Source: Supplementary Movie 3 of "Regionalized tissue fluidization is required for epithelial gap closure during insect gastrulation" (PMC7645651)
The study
The authors film living embryos to ask how the serosa, an extraembryonic epithelial sheet whose cells do not divide, spreads around the egg and closes over the embryo. The opening still left in the sheet is called the serosa window.

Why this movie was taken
To follow individual nuclei of the last few serosal cells at the window. The embryo carries αTub-H2A-eGFP, which labels all nuclei; no other treatment is given. Multi-view light-sheet stacks were taken every 1.5 min (the movie shows far fewer frames) and the egg surface was unrolled into one flat map, anterior to the left. The map's edges are distorted, and the top and bottom edges adjoin on the egg. Colour shows depth, not different markers: green is superficial (serosal nuclei), magenta deeper (embryonic nuclei). Lines are tracks of chosen nuclei, coloured by time. Clock hh:mm, 00:00 to 12:49; the paper counts time from the last (12th) synchronous nuclear division. No scale bar.

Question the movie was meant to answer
Where do the tracked nuclei start, and what paths do they take?

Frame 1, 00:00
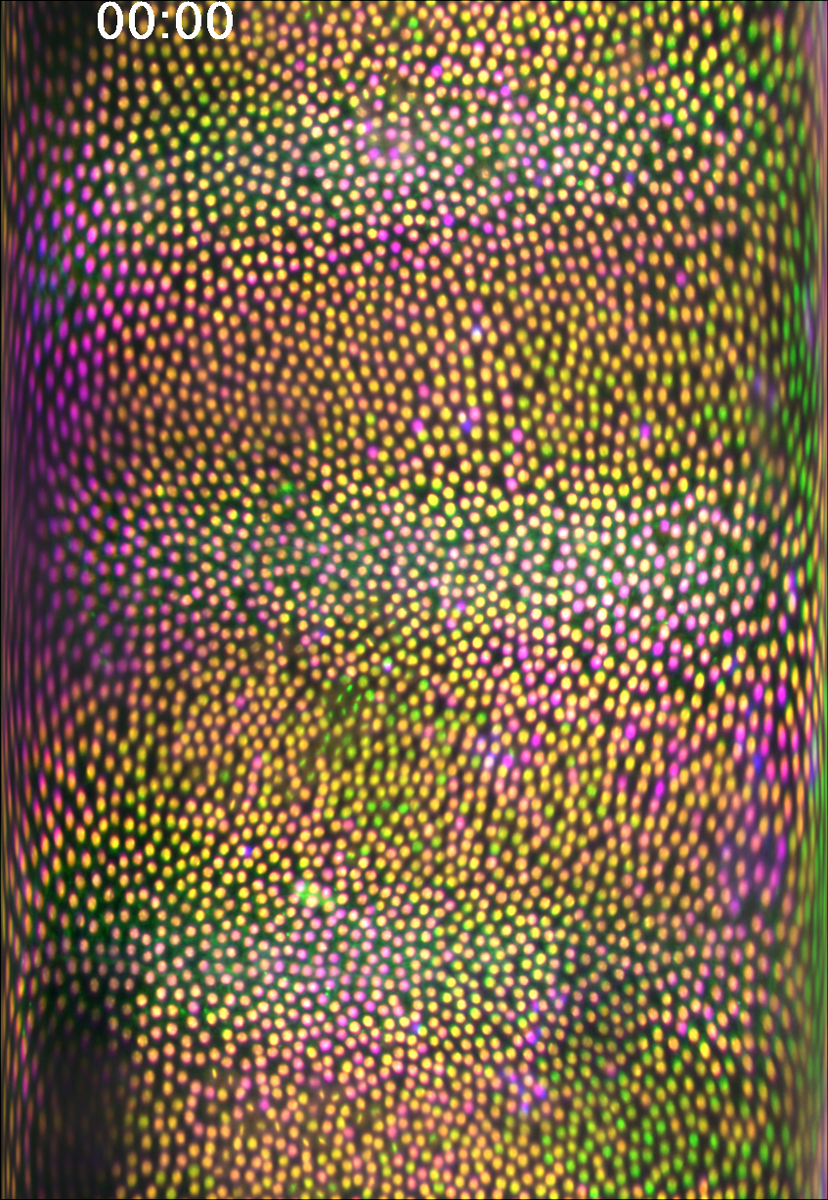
The egg is at the blastoderm stage, with a single layer of nuclei surrounding the yolk. In *Tribolium*, as known from other work, this layer becomes fully cellular after the last synchronous division and then splits into two fates. Anterior-dorsal cells become serosa: they stop dividing, become polyploid and flatten into a thin squamous sheet. The rest form the germ rudiment (embryo plus amnion), which keeps dividing, condenses, and folds inward as the serosa is drawn over it until the window closes ventrally (PMC11274815).

Because serosal cells cannot add to their number, the sheet must cover the egg by stretching, by rearranging its cells, or both. Tracking the last cells at the window tests this: they could keep their places along the rim as it shrinks, or leave the rim and exchange neighbours.

For now the two tissues cannot be told apart. The histone label shows small, similar, closely and fairly evenly spaced nuclei almost everywhere, with no consistent split between superficial and deep layers, no boundary and no window. A few thin, bar-like nuclei in one lateral patch look mitotic; they could be stragglers of the twelfth division or the first cells to begin the next one. No tracks are visible yet, so future rim cells cannot be picked out by appearance. Membranes are unlabelled, so cellularization cannot be judged.

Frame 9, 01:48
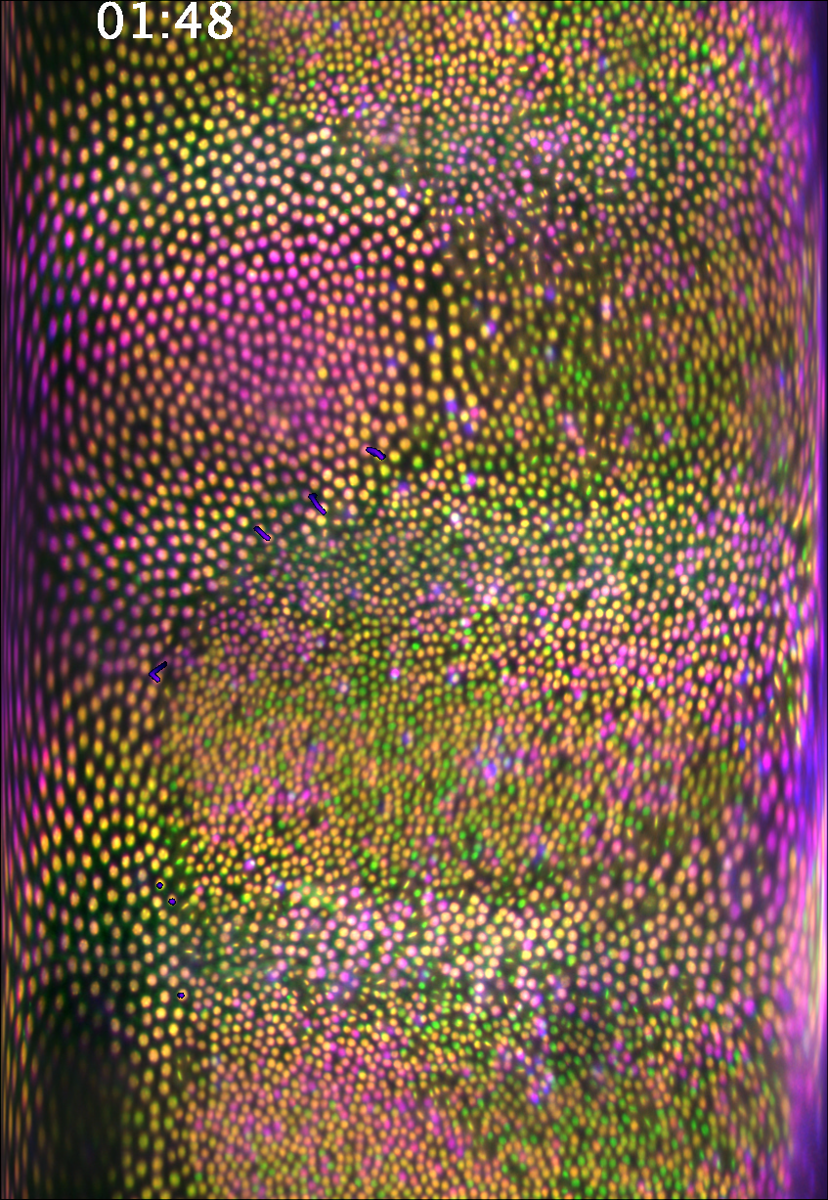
The blastoderm has now split into its two tissues, because the germ rudiment divides again while the serosa does not; other work describes this as a germ-rudiment-specific thirteenth division (PMC11274815). Small, crowded nuclei, with bar-like mitotic figures among them, appeared first in two patches flanking the probable ventral midline and later reached the posterior and dorsal flanks. A ventral strip between the patches still has larger nuclei, so it lags; it may be prospective mesoderm. The bar-like nuclei at time zero lay in one of these leading patches, so they were probably the first cells of this asynchronous wave.

Anterior-dorsal nuclei stay large and widely spaced, marking serosa. Its oblique border reaches farthest back dorsally. Depth does not yet separate the tissues: many dorsal serosal nuclei now lie deep.

The tracked nuclei start on the serosal side of this border, along one flank and the anterior-ventral edge. Their tracks are short or mere points, so sheet spreading has barely begun there; the border arose mainly through differential division.

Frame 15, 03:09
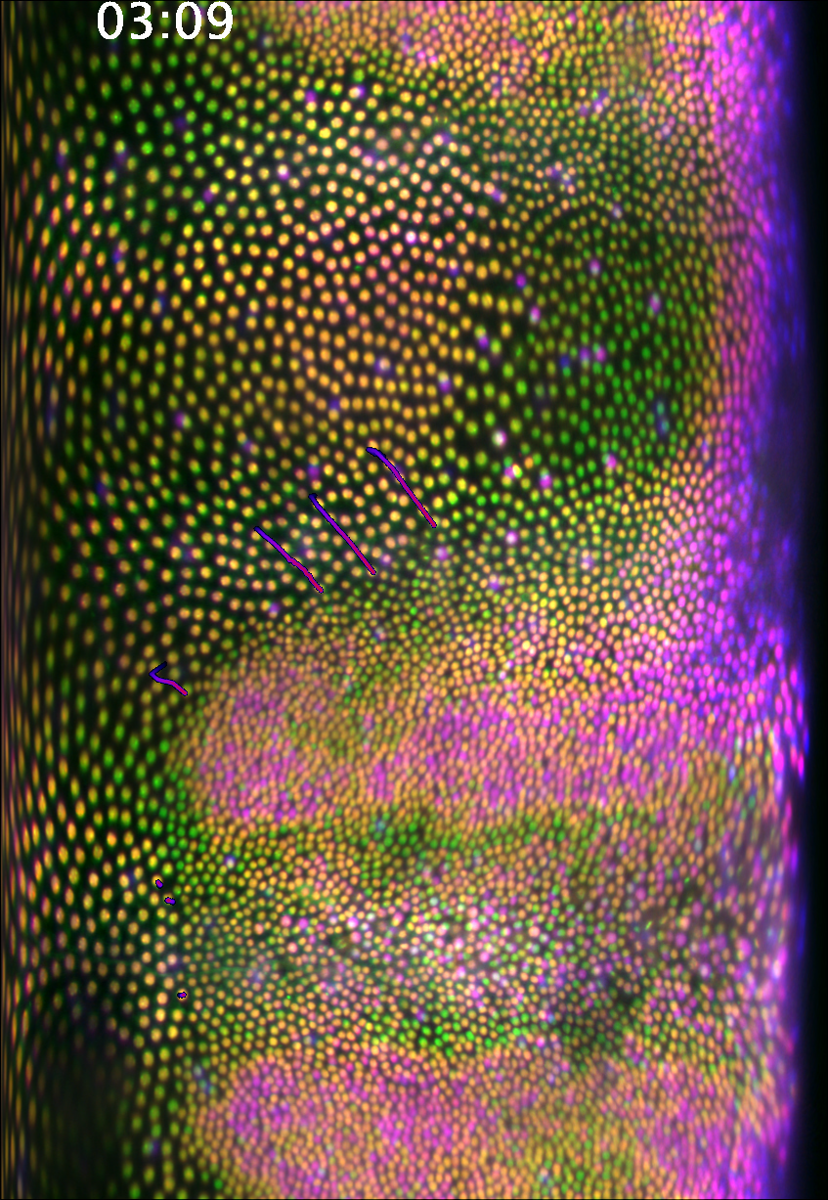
The egg has moved from patterned division to tissue movement. The lagging ventral strip completes its division first: bar-like mitotic figures pass through its large nuclei, which give way to small, crowded ones. The germ rudiment then condenses, its lateral plates becoming denser and deeper, while the tissue at the posterior pole draws inward from the egg surface, probably the start of posterior folding.

Dorsally, the serosa rises toward the surface and its nuclei space out. Small nuclei just behind it also become superficial and sparser, so this region is probably thinning as well; it may be prospective amnion.

The serosa spreads asymmetrically. Three flank nuclei travel posteriorly and ventrally, mostly after about 02:28, while those at the anterior-ventral edge barely move. The flank paths stay nearly parallel and evenly spaced, suggesting coherent sheet movement without visible neighbour exchange so far. The tracks cannot show whether serosal flattening pushes or germ-rudiment contraction pulls.

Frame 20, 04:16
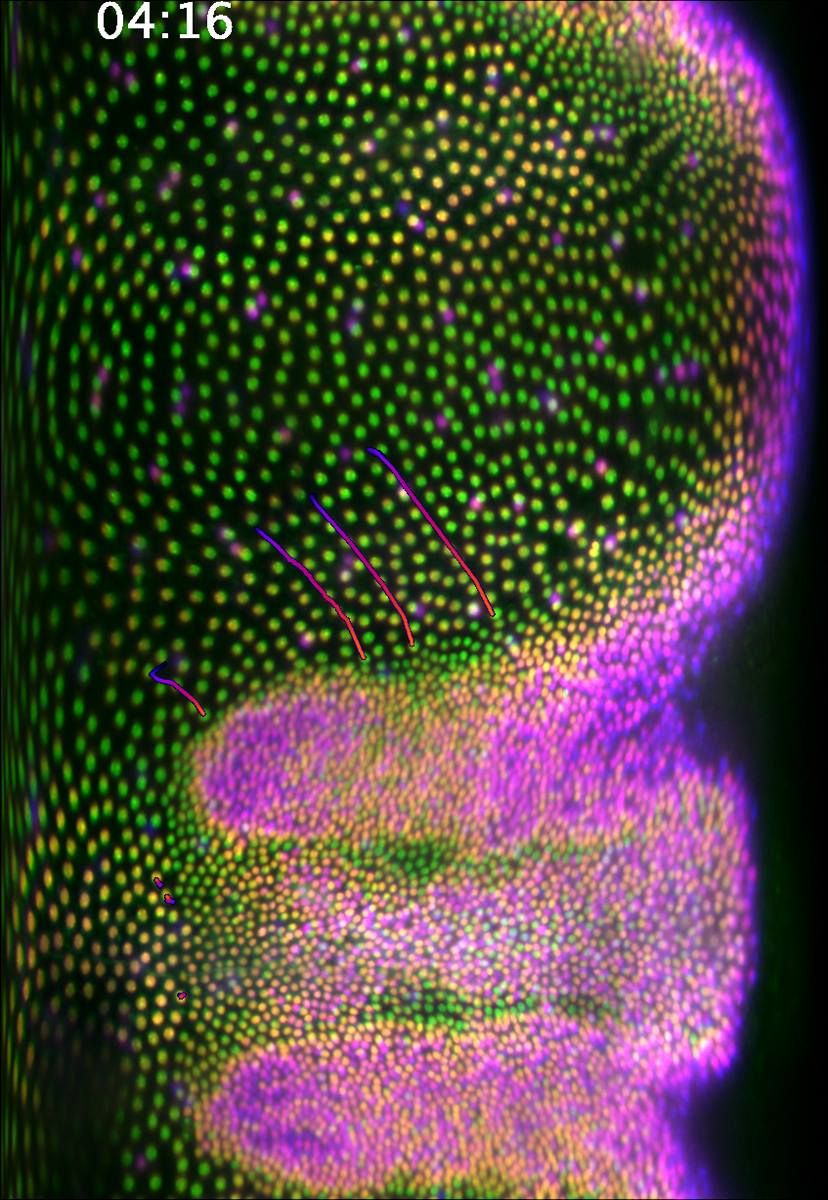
The germ rudiment is now condensing and folding while the serosa is drawn posteriorly over the dorsal side. Its lateral plates become denser, and their anterior ends deepen into rounded lobes, probably the future head lobes. At the posterior, the ventral plate retreats from the pole, and deep nuclei gather in a notch on each flank, where plate meets dorsal tissue. This supports the earlier reading of posterior folding, although surface maps cannot show the fold's interior.

Dorsal nuclei are now superficial and widely spaced almost to the posterior rim, where a band of small, crowded nuclei remains. The presumed amnion has therefore thinned further, moved around the pole, or both.

The three flank nuclei keep travelling, their paths bending more ventrally as they near the lateral plate, with order and approximate spacing kept. A fourth, beside the head lobe, advances less; the anterior-ventral nuclei stay almost still. The future window edge thus advances from the dorsal-posterior side against a nearly fixed anterior edge, still without visible neighbour exchange among tracked cells.

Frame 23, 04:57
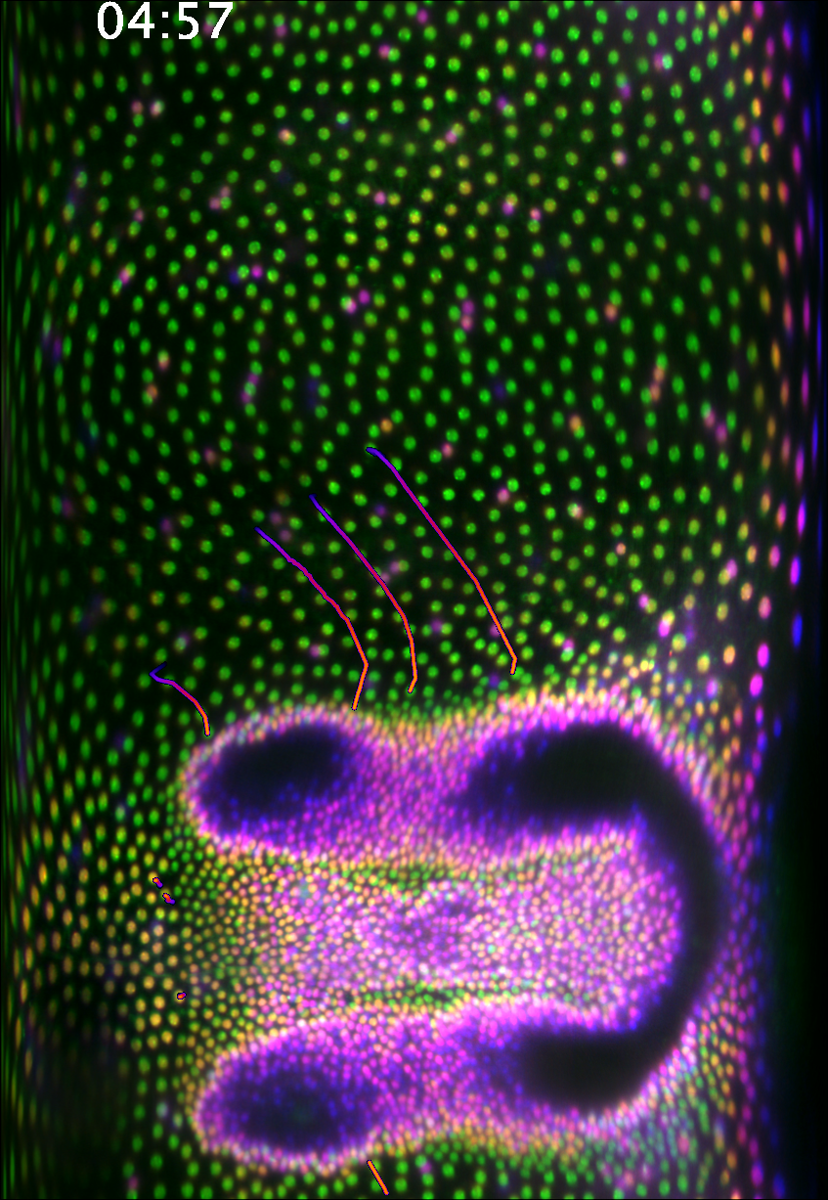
The posterior fold has now rounded the pole, drawing dorsal tissue onto the ventral side over the retreating germ rudiment. The change accelerates after about 04:30: the band of crowded dorsal nuclei passes around the pole, widely spaced serosal nuclei follow, and the two notches join into a crescent between the ventral plate and a rim of deep, elongated nuclei, probably amnion. This supports movement around the pole as one cause of the earlier dorsal change. The crescent is probably the fold's mouth; its interior lies below the mapped depth. The head lobes also sink, but as separate pits: on each flank a bridge of lateral-plate nuclei still divides pit from crescent, so the folds are not yet one continuous groove, and the anterior end is still unfolded.

The three flank nuclei stop travelling posteriorly and turn ventrally, then slightly anteriorly, the most anterior first. Their order holds but their gaps widen, suggesting local stretching rather than neighbour exchange. The anterior-ventral nuclei barely move. A track also enters on the opposite flank, heading ventrally, so both flanks probably converge; its earlier path is not shown.

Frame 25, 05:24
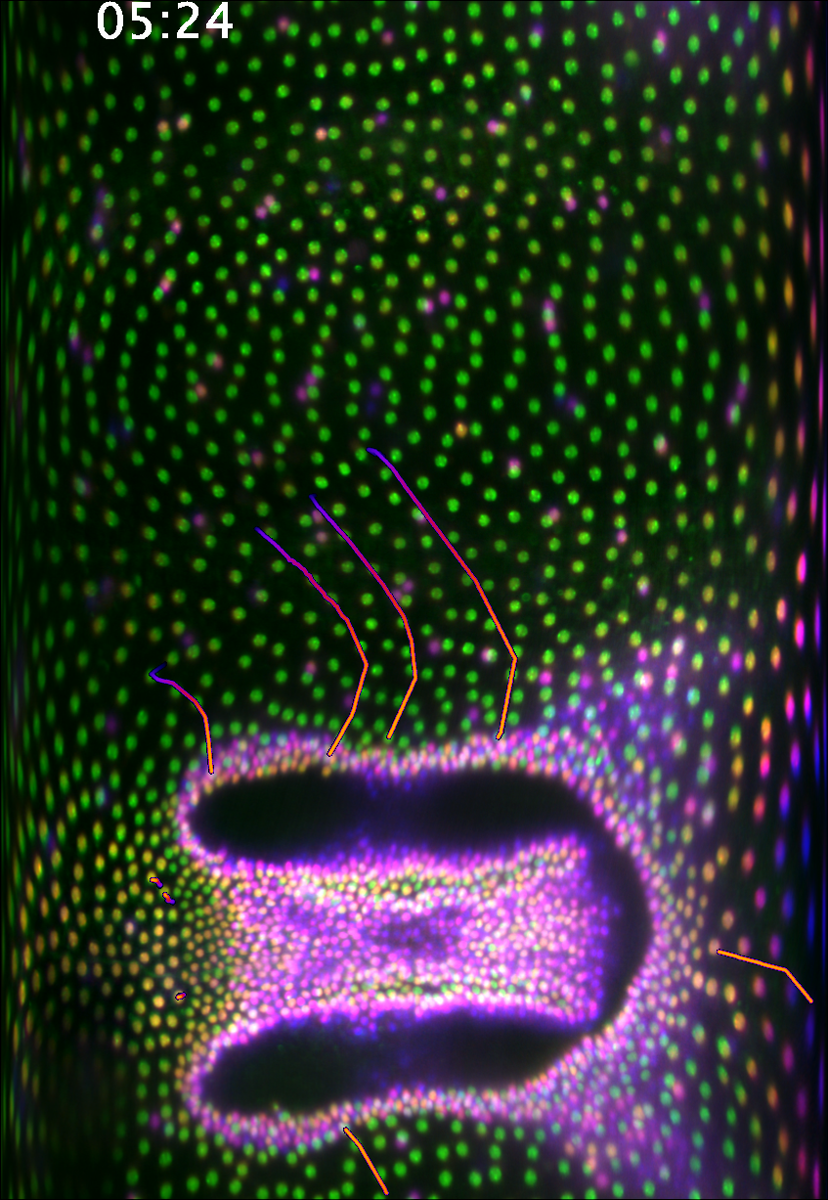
The lateral plates now sink, so the separate depressions at the head lobes and posterior fold join into one horseshoe-shaped groove. The bridge of lateral-plate nuclei on each flank deepens until few remain visible between the lobes and the crescent. The serosa window includes not only this groove but also the ventral plate inside it, which remains continuous with surface tissue only anteriorly. The plate's deeper median patch may be early mesoderm internalisation.

Behind the posterior rim, sparse superficial nuclei overlie deeper ones, supporting a two-layered fold with serosa outside and probably amnion or embryo beneath. The rim advances anteriorly as the ventral plate's posterior end also retreats. A newly shown nucleus rounds the pole and follows the rim, so the window also receives dorsal-posterior serosa. Flank nuclei converge ventrally and slightly anteriorly, keeping order; the foremost reaches the rim's small nuclei. The anterior-ventral nuclei barely move, so closure remains asymmetric.

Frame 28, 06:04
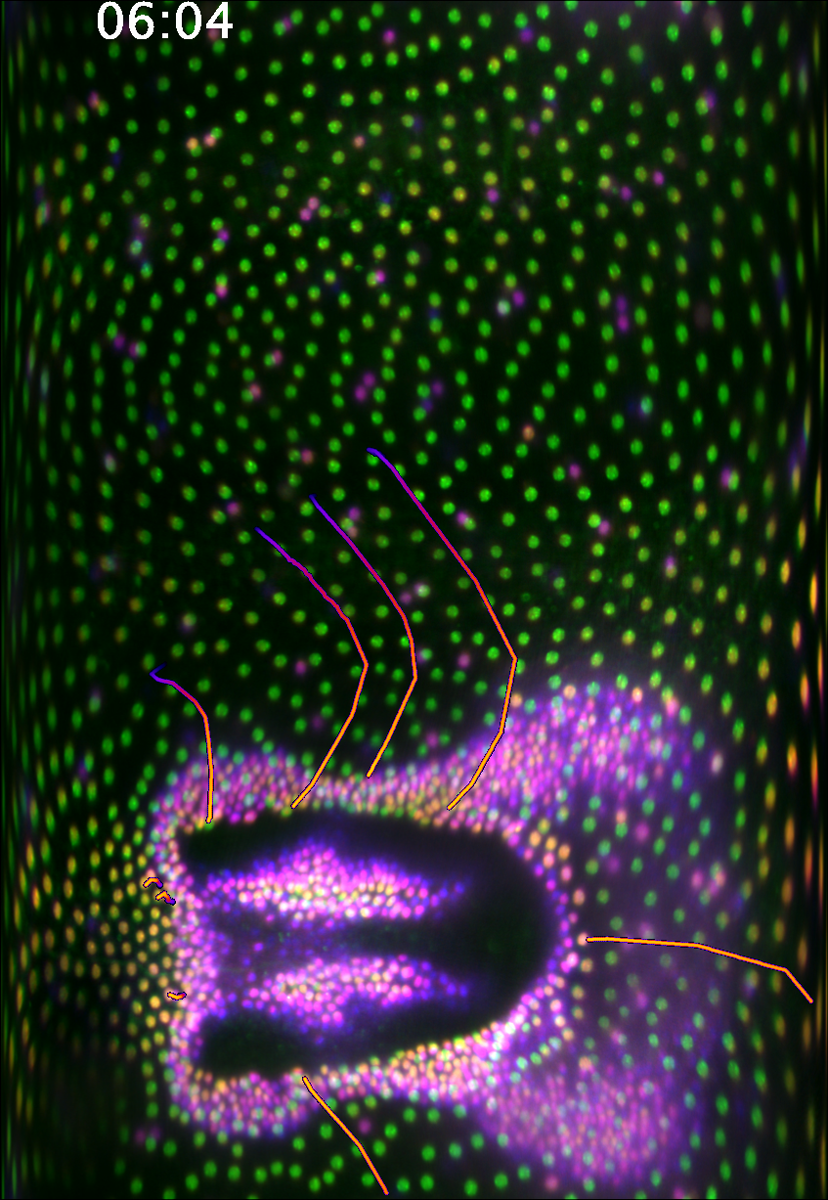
The germ rudiment is now sinking along its midline, probably as prospective mesoderm internalises. After about 05:37 the small median depression becomes a long groove, deepest posteriorly, leaving two superficial ridges of lateral plate. This strengthens the mesoderm reading, although the whole plate is also sinking, posterior end first, and the groove floor lies below the mapped depth. Anteriorly, the plate sinks behind a sharpening rim of crowded nuclei, so an anterior fold is probably beginning.

The serosa window shrinks mainly from behind and the flanks. The posterior tracked nucleus advances straight anteriorly to just behind the rim, and the flank nuclei converge ventrally, most also anteriorly. Several now lie at or near the rim, but one of the flank trio lags behind a band of small nuclei, so tracked cells approach the rim unequally; no neighbour exchange is shown. Anterior-ventral nuclei only shuffle locally. Dense deep tissue beneath sparse serosa now forms two posterior-lateral lobes, probably embryo or amnion already covered.

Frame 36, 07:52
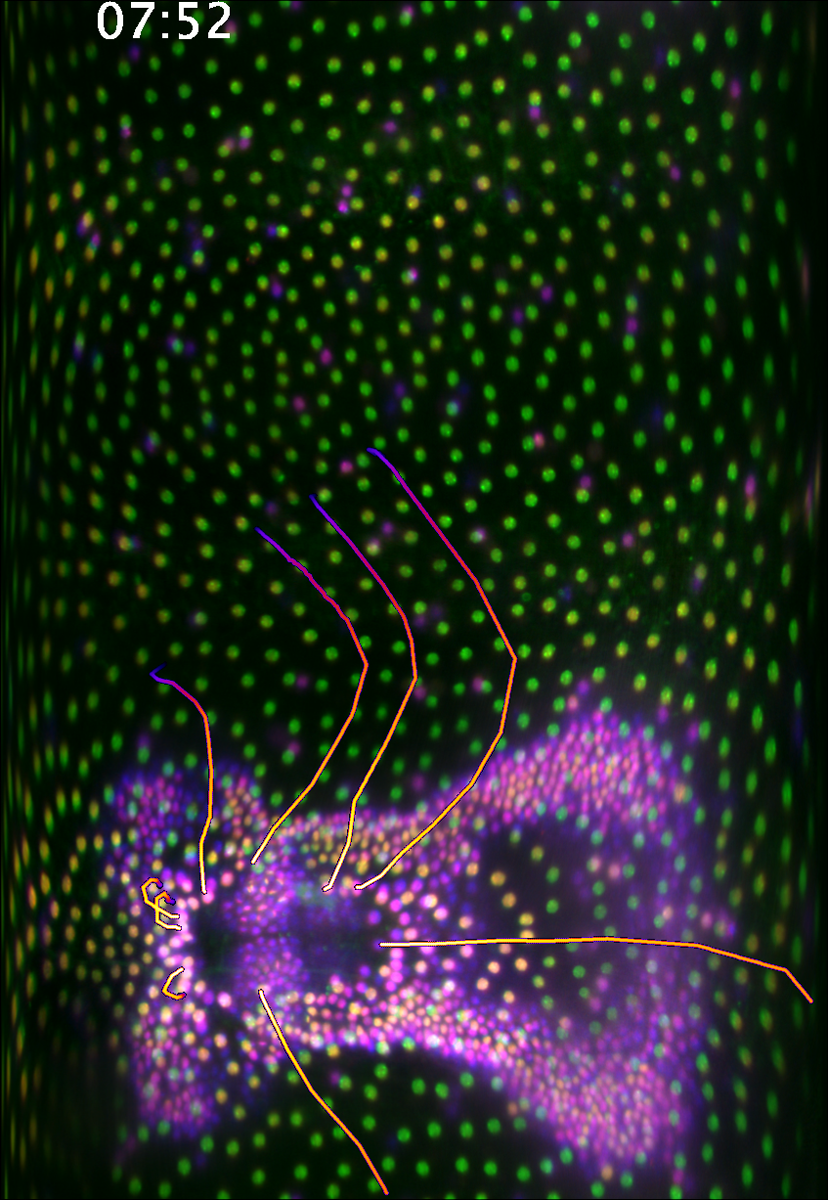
The embryo has now dropped away from the egg surface on all sides, so the horseshoe groove becomes a complete serosa window. Between about 06:18 and 06:45 the plate's anterior connection to the rim disappears and most of both lateral ridges sink, leaving two deep patches. Dense tissue also spreads beneath the anterior flanks, probably folded head lobes. From about 07:39 the deep patches look denser and meet across the midline, with small bright bars among their nuclei that resemble mitotic figures, so embryonic tissue may be dividing as well as rising or converging.

The window shrinks steadily in length and width. Dorsal serosal nuclei, about four times sparser on the map than at 01:48, space out little after 06:04, so further closure probably draws on cells nearer the window. Anterior-ventral nuclei, by contrast, thin out markedly between about 05:37 and 06:58. The tracked ones there finally turn posteriorly, but travel far less than the posterior nucleus, which keeps a nearly straight anterior course.

The lagging flank nucleus passes the band of small nuclei, which therefore probably lies beneath the serosa, and ends close to its posterior neighbour. Flank spacing thus collapses locally, reversing the earlier widening. Large nuclei now sit in loose rows behind the posterior rim. Both suggest crowding and perhaps cells leaving the rim, though no exchange is directly resolved.

